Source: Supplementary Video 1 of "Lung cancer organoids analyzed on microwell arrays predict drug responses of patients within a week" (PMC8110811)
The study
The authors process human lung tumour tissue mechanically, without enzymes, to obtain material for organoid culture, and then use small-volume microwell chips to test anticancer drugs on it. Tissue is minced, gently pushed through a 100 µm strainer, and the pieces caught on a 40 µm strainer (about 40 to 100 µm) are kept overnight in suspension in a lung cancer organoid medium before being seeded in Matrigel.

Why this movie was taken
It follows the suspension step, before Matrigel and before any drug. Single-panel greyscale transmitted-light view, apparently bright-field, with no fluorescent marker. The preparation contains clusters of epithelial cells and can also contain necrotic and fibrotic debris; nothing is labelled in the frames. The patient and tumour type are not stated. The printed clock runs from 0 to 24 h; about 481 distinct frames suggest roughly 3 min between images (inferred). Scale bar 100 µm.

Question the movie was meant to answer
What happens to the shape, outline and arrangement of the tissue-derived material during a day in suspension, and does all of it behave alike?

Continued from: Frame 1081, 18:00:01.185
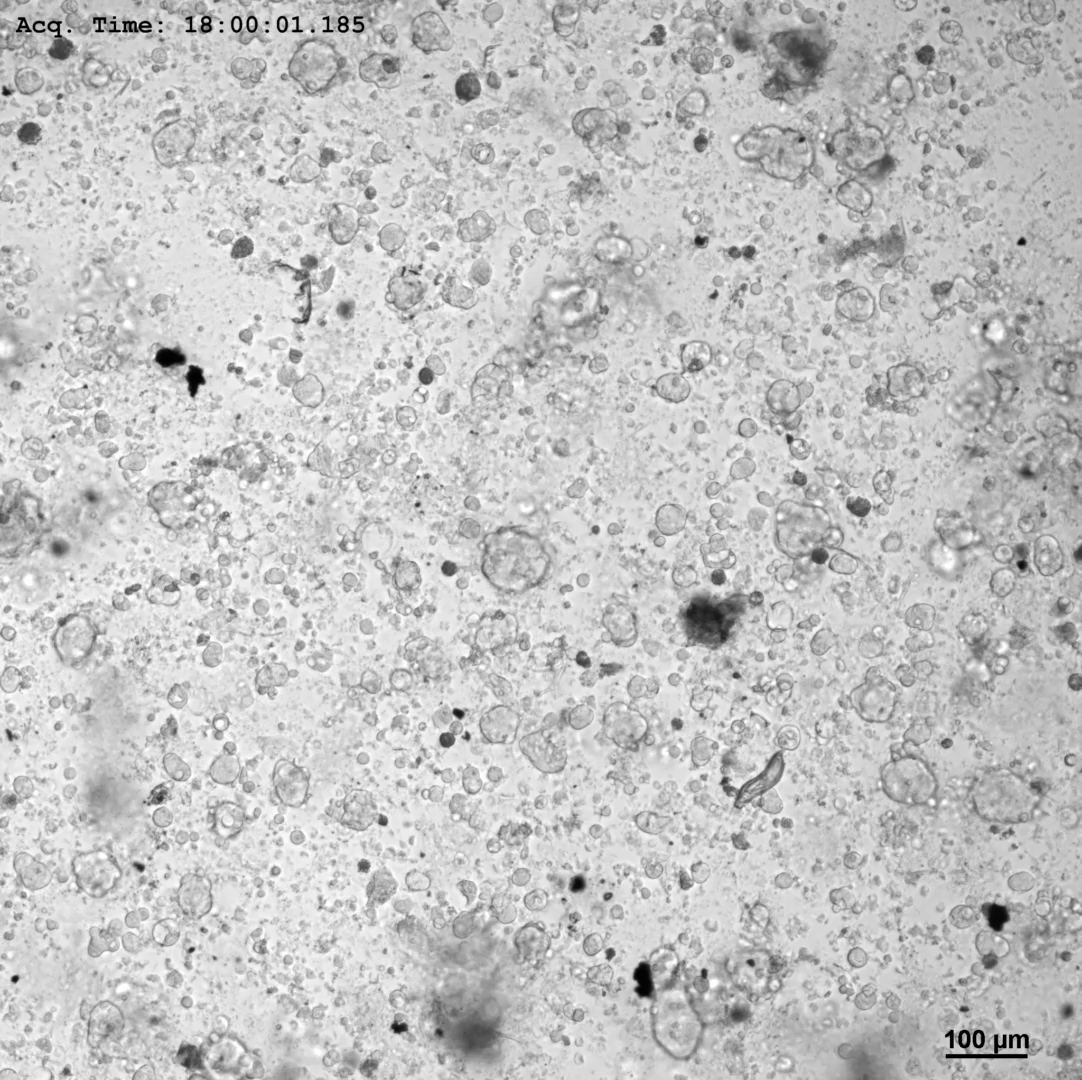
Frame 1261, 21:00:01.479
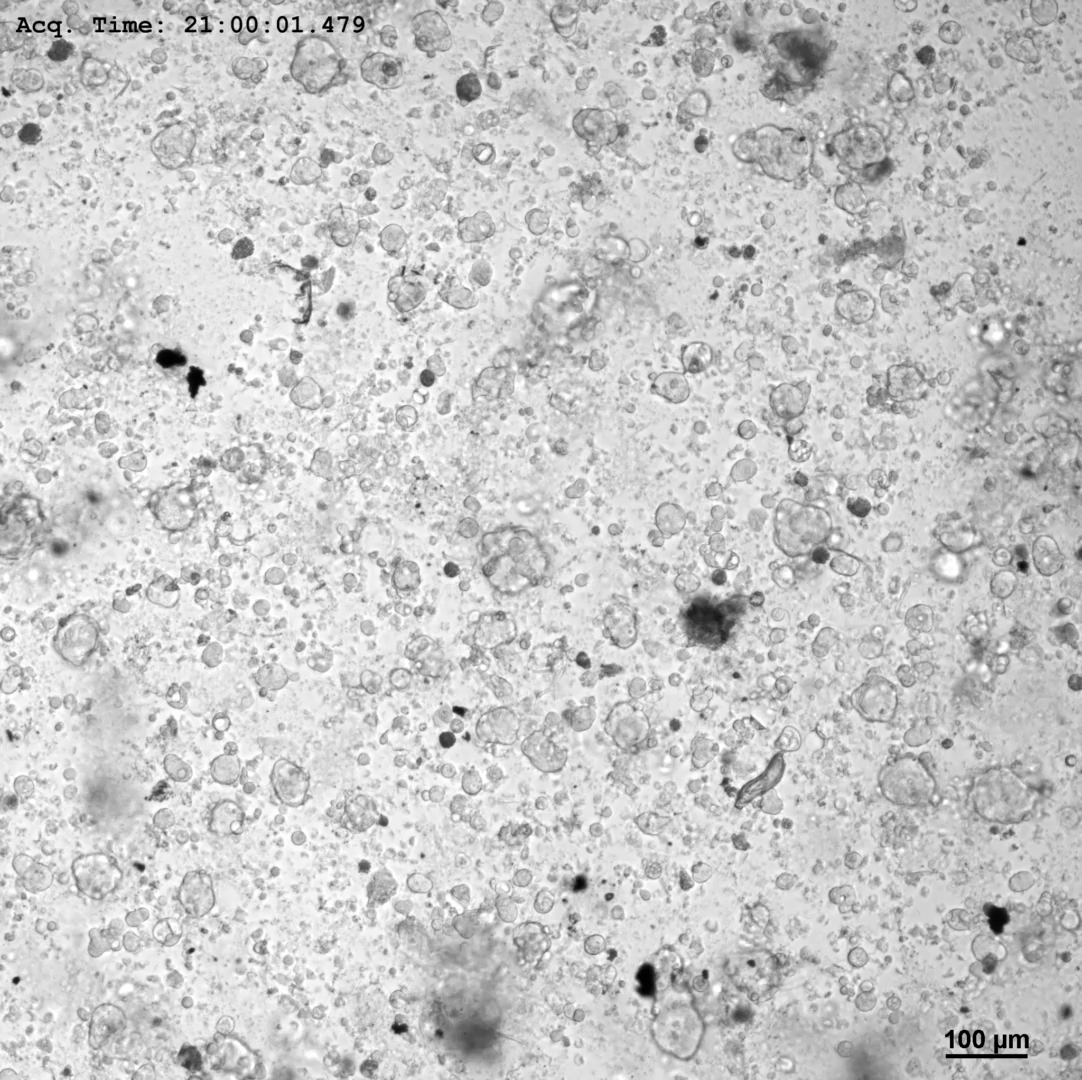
The adhesive clusters are holding together while their surfaces diverge: some still round up, while others become more lobed. The fused body at the lower edge shortens and broadens to almost equal length and width, so its cells are probably still rearranging under shared tension. The small body at its upper end remains outside, so the joining suggested earlier has not happened. Left of the curved strand, a granular triangular cluster draws into a compact body.

The large mid-field cluster changes in the opposite direction: its size is similar, but its rim is more scalloped around several bright compartments, and a round cell-like body now stands out inside. Boundary cells may be rounding as cortical tension becomes uneven, or fluid may be collecting inside; its firm overall cohesion argues against simple disintegration. The lobed cluster at the upper right also becomes more crenulated.

The clear sphere beside the fibrous clump has grown to about 31 by 34 µm and bursts at 19 h: between two images about 3 min apart its bright, thick-rimmed volume vanishes, leaving only a faint arc, a small round remnant and its intact partner. Its neighbours stay equally sharp, so this is rupture rather than loss of focus, and it fits an osmotically swollen, dying cell. The opaque fragments and strand stay passive.

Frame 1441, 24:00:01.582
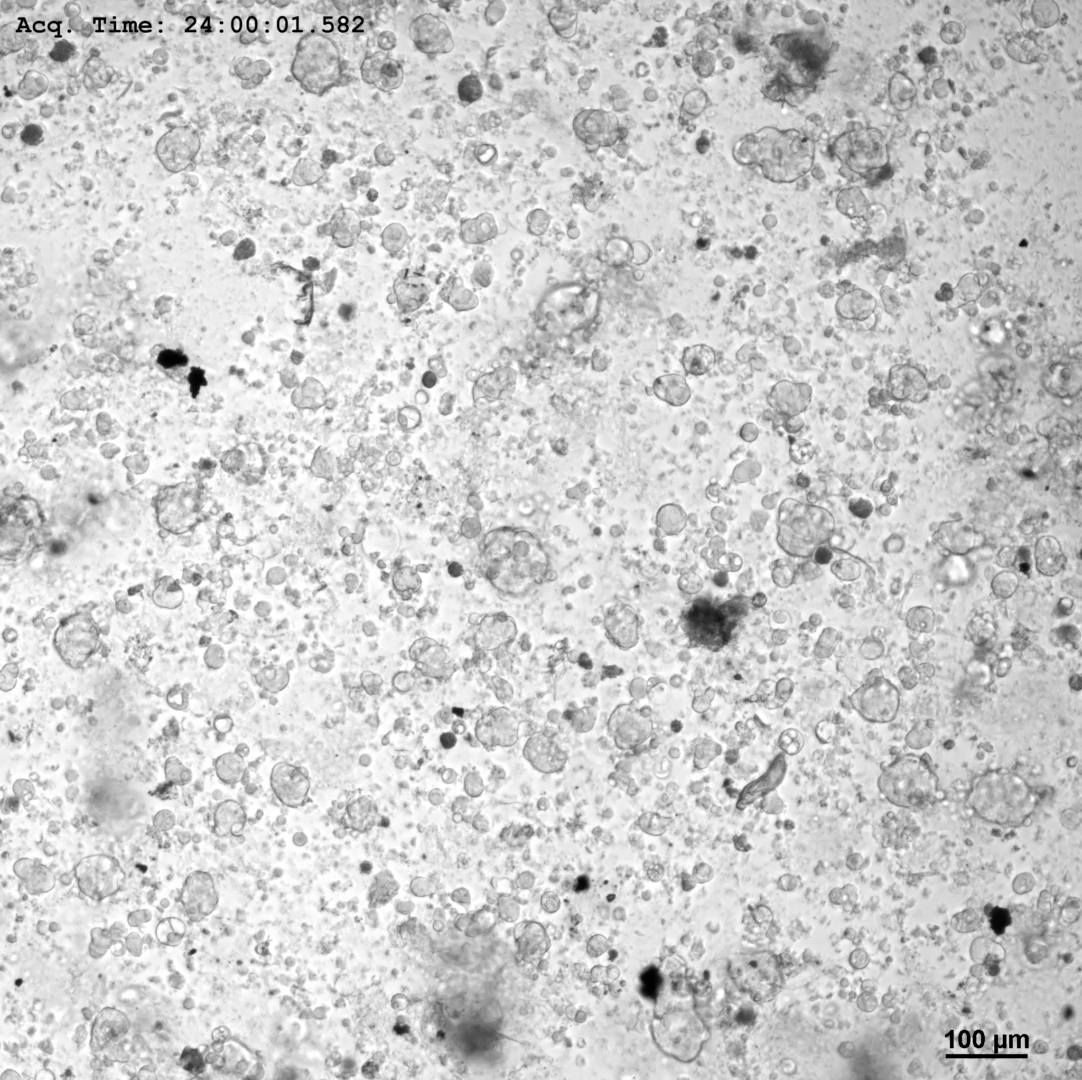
The adhesive clusters keep remodelling in place, and some recover smooth surfaces, so the lobing seen earlier was partly reversible. The large mid-field cluster regains a flatter, more continuous rim around several bright compartments and an enclosed round body. Its boundary cells have probably spread again under shared cortical tension, which argues against progressive disintegration, although the compartments could still be vacuoles, small lumens or dying cells. A bumpy body near the lower edge also smooths along its upper side.

Not all clusters converge. The oval at the upper left keeps a sharp rim, but a smaller rimmed body nearer that corner turns lobed and granular, mostly in the last half hour, consistent with weakening adhesion, death or a small focus change. Left of the strand, the granular half of the separated pair balloons into a thin-walled clear ring at about 23 h and has lost part of its outline by 24 h, probably another cell swelling and failing. Large fusions are not evident, and the small body above the fused lower-edge cluster remains separate.

Over the day, cohesive pieces rounded, fused and kept reshaping. From 9 h several traced outlines still enlarged by about a quarter to a third, although the mid-field cluster gained less than a tenth from 12 h and the opaque fragments did not expand, so slow swelling, flattening or growth is added to rearrangement. Many single cells stayed separate and the strand and opaque fragments never rounded. This active reshaping suggests living, contractile cells, but does not prove tumour identity or viability.

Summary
Cells in mechanically dispersed lung tumour tissue probably use cadherin junctions and cortical actomyosin to pull themselves into cohesive bodies; neither is labelled here. At 0 h most clusters are loose, with cells bulging separately. Rearrangement and settling are fastest in the first hour and slow steadily afterwards. By 3 h many clusters have compacted, some parting and others joining, too soon for growth to explain it. By 6 h the two-lobed mid-field body is compact but still bumpy. By 12 h it has a smooth rim at similar size, and two stacked bodies at the lower edge, in contact from about 9.5 h, have merged into one elongated cluster, carrying an attached opaque fragment with them. From about 15 h large fusions become rare and clusters mainly remodel in place. The mid-field cluster becomes scalloped by 18 h, more so by 21 h, then partly smooths by 24 h, so a smooth rim is a dynamic state. Several clusters also enlarge slowly, by about a quarter to a third in outline area from 9 to 24 h. Many single cells never join. The opaque fragments and curved strand never round.

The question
Loose, irregular clusters become rounder, sharply outlined bodies through compaction, local fusion and surface smoothing, and the material does not all behave alike. The 0 and 6 h frames show the main change; the 12 h frame shows further fusion and smoothing, and the 18 and 24 h frames show slower remodelling. Some clusters become granular or stay lobed, many cells stay single, some small bodies swell and burst, and opaque or fibrous pieces stay passive unless cells pull them. The movie answers clearly for shape and outline. It answers only partly for internal arrangement, and cannot show why pieces differ, because identity, viability, junctions and lumens are unlabelled and focus varies with depth.

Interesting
1. The large mid-field cluster scallops and then partly smooths around bright compartments and an enclosed round body (12 to 24 h), while other clusters enlarge. Cortical tension may fluctuate, fluid may collect in vacuoles or lumens, or cells may divide. The shape change is fairly certain, its cause is not. Membrane, F-actin and ZO-1 imaging in 3D, with blebbistatin and a division marker, would test this.

2. Fusion is selective and forceful: the lower-edge bodies merge by 12 h and an attached opaque fragment moves about 38 µm toward them between 6 and 12 h while the curved strand stays still, yet the small body above them stays separate, and the upper-right cluster is still lobed at 24 h. Adhesion may differ, or junctions may mature and jam the cells. Confidence is moderate. Differently dyed fragments with E-cadherin imaging or blocking, and attached beads to read traction, would test this and show whether fused organoids mix tumour subclones.

3. One small body beside the fibrous clump swells into a clear sphere of about 33 µm by 15 h and bursts within about 3 min at 19 h; another small body balloons at about 23 h. Poorly attached cells may lose volume control and die. The rupture is fairly certain, the kind of death is not. Live propidium iodide and caspase-3/7 reporters, comparing single and clustered cells, would decide.

